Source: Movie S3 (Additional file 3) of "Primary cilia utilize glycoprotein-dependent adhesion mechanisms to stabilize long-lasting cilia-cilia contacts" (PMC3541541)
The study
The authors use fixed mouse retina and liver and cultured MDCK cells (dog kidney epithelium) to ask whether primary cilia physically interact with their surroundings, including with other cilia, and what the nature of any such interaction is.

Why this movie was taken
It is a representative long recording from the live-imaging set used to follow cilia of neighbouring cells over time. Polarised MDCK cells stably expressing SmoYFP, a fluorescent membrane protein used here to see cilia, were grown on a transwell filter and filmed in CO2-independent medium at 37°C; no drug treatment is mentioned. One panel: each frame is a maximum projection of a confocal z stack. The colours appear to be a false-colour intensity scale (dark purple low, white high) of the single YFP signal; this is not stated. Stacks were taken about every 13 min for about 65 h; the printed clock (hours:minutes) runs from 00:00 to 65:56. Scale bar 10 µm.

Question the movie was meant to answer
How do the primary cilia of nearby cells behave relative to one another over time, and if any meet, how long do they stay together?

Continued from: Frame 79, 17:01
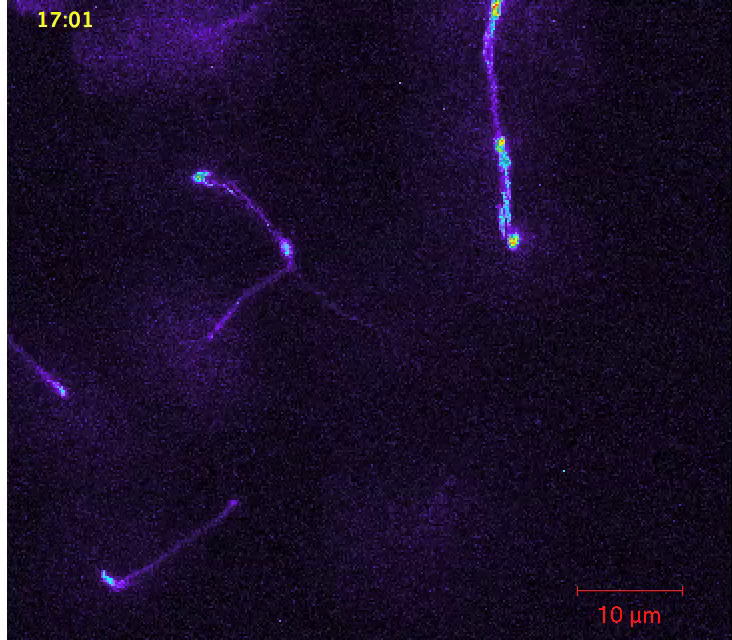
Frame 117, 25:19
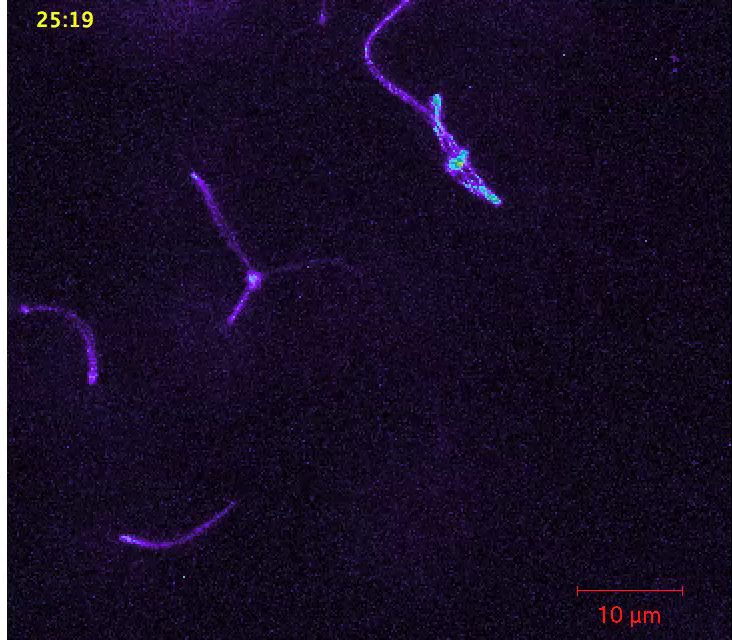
The left-central trio has kept all three cilia at its meeting point for about 13 h since 12:00. At 18:20, when cell bodies show most clearly, the three cilia lie over three adjoining cells. The dim third shaft bends over its own cell and its outer part is almost too faint to follow at 18:07-18:20. By 18:59 it is a slack curve running to the node, and it straightens by 20:44, so it probably stayed attached while its slack changed. From 17:28 to 17:54 a loop 2-3 µm wide sits at the node, probably a free tip curled beyond the join, which suggests that the shafts adhere along their sides rather than strictly end to end. The two brighter shafts remain joined about 21 h after first contact. The bright spot now sits at the fork, fitting clustered tips.

The right-hand chain, associated for over 11 h, probably also adheres along shafts. At 18:20 and 25:19 the middle cilium enters as a side branch, and parallel strands run on toward the lowest base.

The lower-left cilium reversed its bend while its ends stayed about 10-12 µm apart, and the bottom-left one bowed as its base moved toward a nearly stationary tip. Both behave like slack shafts tethered at each end, to partners still unseen.

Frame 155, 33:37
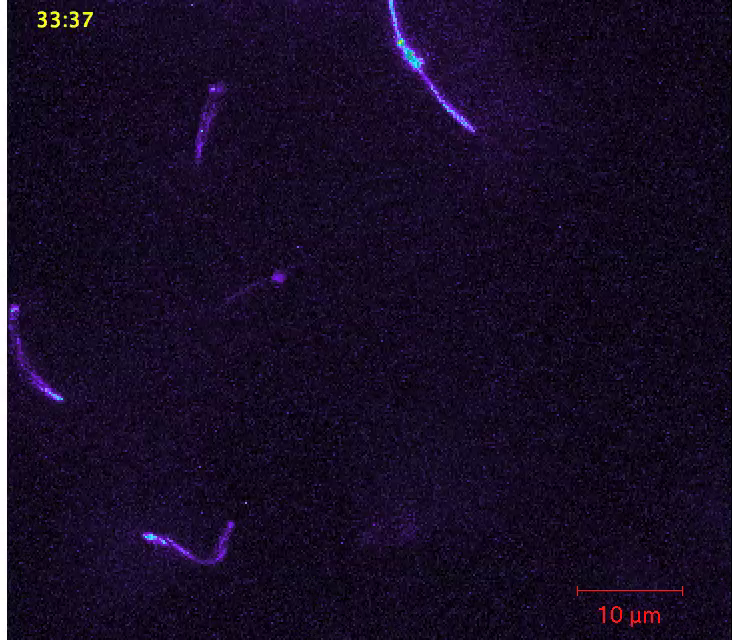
The left-central trio has lost its upper partner, while the lower and dim third cilia stay joined. All three shafts still meet at 27:17, but at 27:30 the upper cilium is a short, changing fan at its own base, about 9 µm from the node. It never rejoins, so this is probably a real release within one 13-min interval, about 23.5 h after first contact. From 32:58 it lies as a smooth, dim shaft about 7 µm long, so it may be steadied again by something unseen. The remaining two form a continuous arc at 29:28 and 32:18, although the dim arm drops from view around 30:07 and is barely traceable at 33:37. The spot stays with them, so it was not simply the upper cilium's tip; overlapping tips or retained membrane remain possible.

The right-hand chain has been associated for over 19 h. Its middle cilium swings as a side branch, folds along the chain and swings out again, so attachment still permits pivoting.

The bottom-left cilium buckles into a U as its ends come within about 8 µm. At 30:47 its tip lies near its cell's edge, where an unseen neighbour could hold it.

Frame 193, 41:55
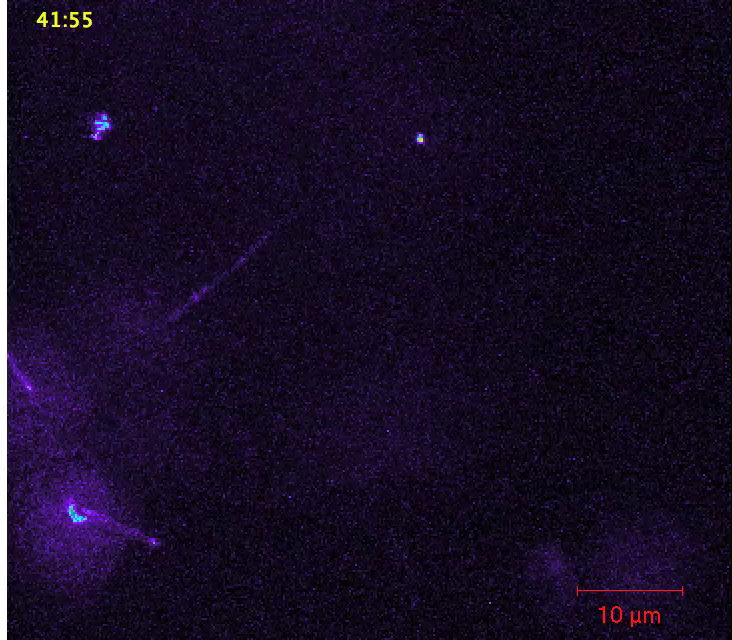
The right-hand chain probably let go of its lowest cilium after about 21 h, while a left-central pair stays linked. At 34:55 a thin strand still joins that cilium's base to the bright join. At 35:09 the strand is gone and the chain ends at the join, and from 36:40 the released cilium sits as a compact spot over its own cell. The thinning may be stretched membrane or a shift in imaging depth. The rest of the chain leaves the field.

The left-central pair, the lower and dim third members of the trio, spans about 14 µm between two cell bodies at 36:27 and stays nearly straight, though faint, to 41:55. Its bright spot remains as a bead about 6 µm from the lower base until 36:40. A weaker bead recurs about 4 µm from it at 41:55, so the spot still travels with the bond and may mark the overlap. The former upper partner remains apart, first as a straight shaft and from 35:35 as shifting fragments, supporting true release.

The bottom-left cilium folds as its ends approach. By 39:04 a sharp elbow separates a bright segment over its cell from a dim arm, ending in a spot beyond the cell's haze. That arm could be the previously unseen neighbour's cilium, though one kinked shaft remains possible.

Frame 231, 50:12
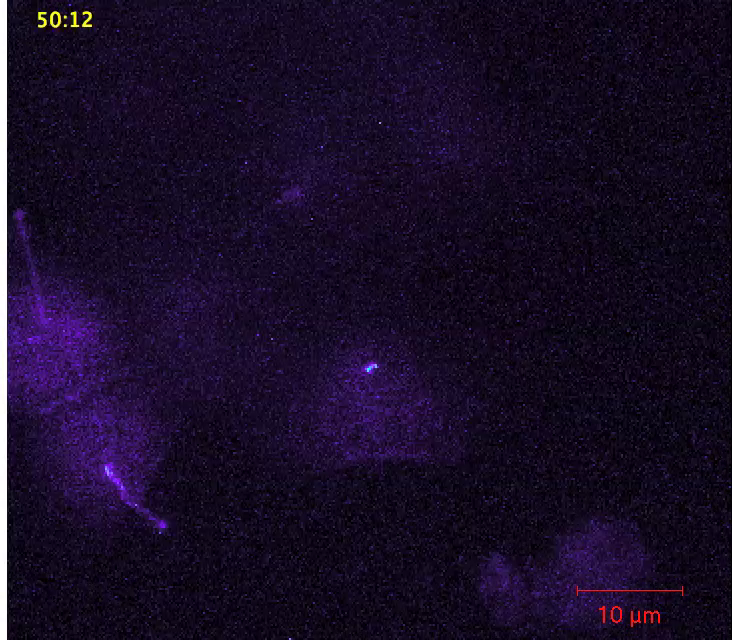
The left-central neighbours' cilia have probably separated after about 34 h together, counting from 12:00. Their strand still spans about 13 µm at 44:45, with a bright bead along it. At 46:04 a gap of about 3 µm divides two shafts, but a continuous path is back at 46:17 and 46:30. From 46:43 only the shaft of the cell farther from the lower-left group is traceable, ending in a small knob and shrinking to a faint patch by 50:12. At 49:46 a compact spot appears over the other partner's cell, as expected of a freed, upright cilium. The whole strand also vanished at 43:39-43:53 and then returned, so a shift in imaging depth could still hide a surviving link.

The bottom-left cilium unfolds by 44:45, yet its bulbous tip stays about 8 µm from its base, supporting a lasting tip tether. Its elbow and brightness step soften into one tapering shaft, which weakens my two-cilia reading at 41:55. The cell above it now extends a taut cilium of about 10 µm beyond its haze, with no partner visible at its bulbous tip.

The lower-centre cell gains a bright spot from about 47:09, either a new short cilium or one entering the imaged depth.

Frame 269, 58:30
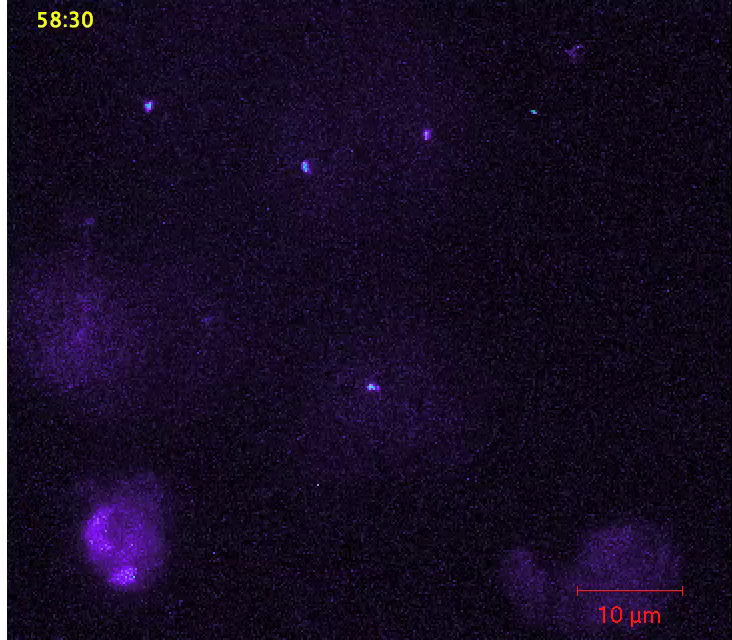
The bottom cell has lost its visible cilium and is probably dying or being squeezed out of the epithelium. At 53:55 it still carried a cilium; at 54:08 that cilium was gone, and by 54:21 the cell was a sharply rounded body about 10 µm across, with SmoYFP in intense internal patches around a dark round region, probably the nucleus or a vacuole. Mitotic rounding with cilium loss looks similar at first, but this cell stays undivided for over 4 h, shrinks to about 8 µm and from about 57:12 carries a pale bulge on one side, favouring death or extrusion. Before this, its tip-to-base distance rose from about 7 to 10 µm, which weakens my fixed-tether reading.

The cell above kept a smooth shaft of about 10 µm, its tip moving with the cell; it dims by 58:30, and no partner ever appeared.

Several upper cells again show compact cilia, well apart and unlinked, including the two former left-central partners. Their return supports a changing imaged depth, but their separation also strengthens the release inferred by 50:12.

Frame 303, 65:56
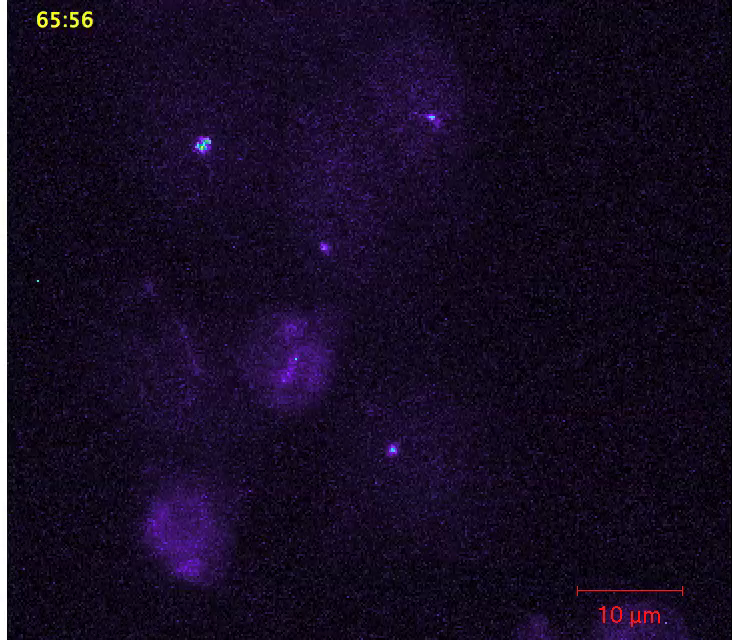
A second cell has rounded up, probably dying or leaving the epithelium like the bottom cell. By position it is the one that carried the lower left-central cilium. By 59:36 it is a body about 8 µm across with SmoYFP massed inside it, and by 65:56 that signal has condensed into an irregular streak. It stays undivided for over 6 h, which argues against mitosis. The bottom cell's internal patches dim and its shrinkage has stopped at about 8 µm across. A third rounded, dim body with a small satellite has lain near the bottom edge since about 38 h, so cell loss may have begun earlier.

The left-hand cell kept its long cilium, about 9-10 µm, so its dimming at 58:30 was probably a change in imaged depth. Its base swings to the other side beneath a bulbous tip that moves only about 3 µm after 59:49, suggesting the tip is held, though no partner appears.

The other traceable cilia remain apart, mostly as spots, and the lower-centre one briefly tilts into a short rod at 60:54. No new link is evident, so the durable contacts were earlier, lasting from hours to well over a day; declining cell health may contribute.

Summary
Each MDCK cell extends one apical cilium, a flexible axoneme on an elastic anchor, marked by SmoYFP in its membrane. Free cilia sway, appearing as changing fans or fragments. The long upper right-hand cilium stayed taut until 01:44, then swayed freely by 01:57. From 03:55 two left-central neighbours' cilia were linked, repeatedly bending and swinging as a unit. From 05:40 a right-hand pair met at a shared elbow. They came apart from 11:34, after an earlier apparent gap at 10:55, lined up again from 13:19, and by 13:45 formed a chain with a third cilium. Meanwhile a dim third cilium joined the left-central pair at 12:00 and stayed, often as a slack curve. The upper left-central partner was released between 27:17 and 27:30, the chain's lowest cilium between 34:55 and 35:09, and the last left-central link probably between 46:30 and 46:43. Random bending probably brings cilia together and adhesion then holds them. Later cilia stood apart, and two cells rounded up, possibly dying.

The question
Neighbouring cilia meet and stay attached through bending and base movement, then can release. The movie answers this partly: association is clear, but durations are approximate. The first left-central pair lasted about 23.5 h, with brief apparent gaps such as 06:06 and 09:36, and the pair left behind was together about 34 h (12:00 to 46:30). The right-hand pair first lasted about 5 h 40 min, and the chain's lowest link about 21 h. One three-cilium touch at 06:33 was brief. The 00:00 frame shows mostly separate cilia, 08:04 the right-hand contact, 25:19 a three-way node and the chain, and 65:56 no clear link. Projections, 13-min sampling, dim partners and changing imaged depth obscure exact contact and release times. The bond's molecular nature is not shown here; outside this movie, a commentary reports contacts that resist calcium chelation but are lost when glycoprotein processing is blocked (PMC3541542).

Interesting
1. Three cilia share one junction or form a chain, and single members leave while others stay linked (25:19, 27:30, 35:09). Contacts may be independent bonds that build changing networks. A loop at the node (17:28-17:54) and parallel strands in the chain suggest adhesion along the shafts. I am fairly confident of the association, less so of the bond arrangement. Two-colour mosaic cultures with faster imaging, then electron tomography, would test this.

2. A bright spot forms at the left-central node by 12:13, stays with the remaining pair after the upper partner leaves (28:09, 36:14), and recurs as a weaker bead on the strand until about 44:58. It could be overlapping tips, trapped membrane or accumulated receptor. Confidence is moderate for the spot travelling with the bond and low for its cause. Comparing SmoYFP with a general membrane dye and an axoneme marker, with photobleaching, would separate these.

3. Some cilia hold smooth arcs without a visible partner (lower-left at 03:03 and 08:04). They may be tethered to unlabelled cilia or the cell surface, but stiffness or reduced sway could look the same. Confidence is low. Labelling every cilium and cutting near the tip by laser, watching for recoil, would test tethering.

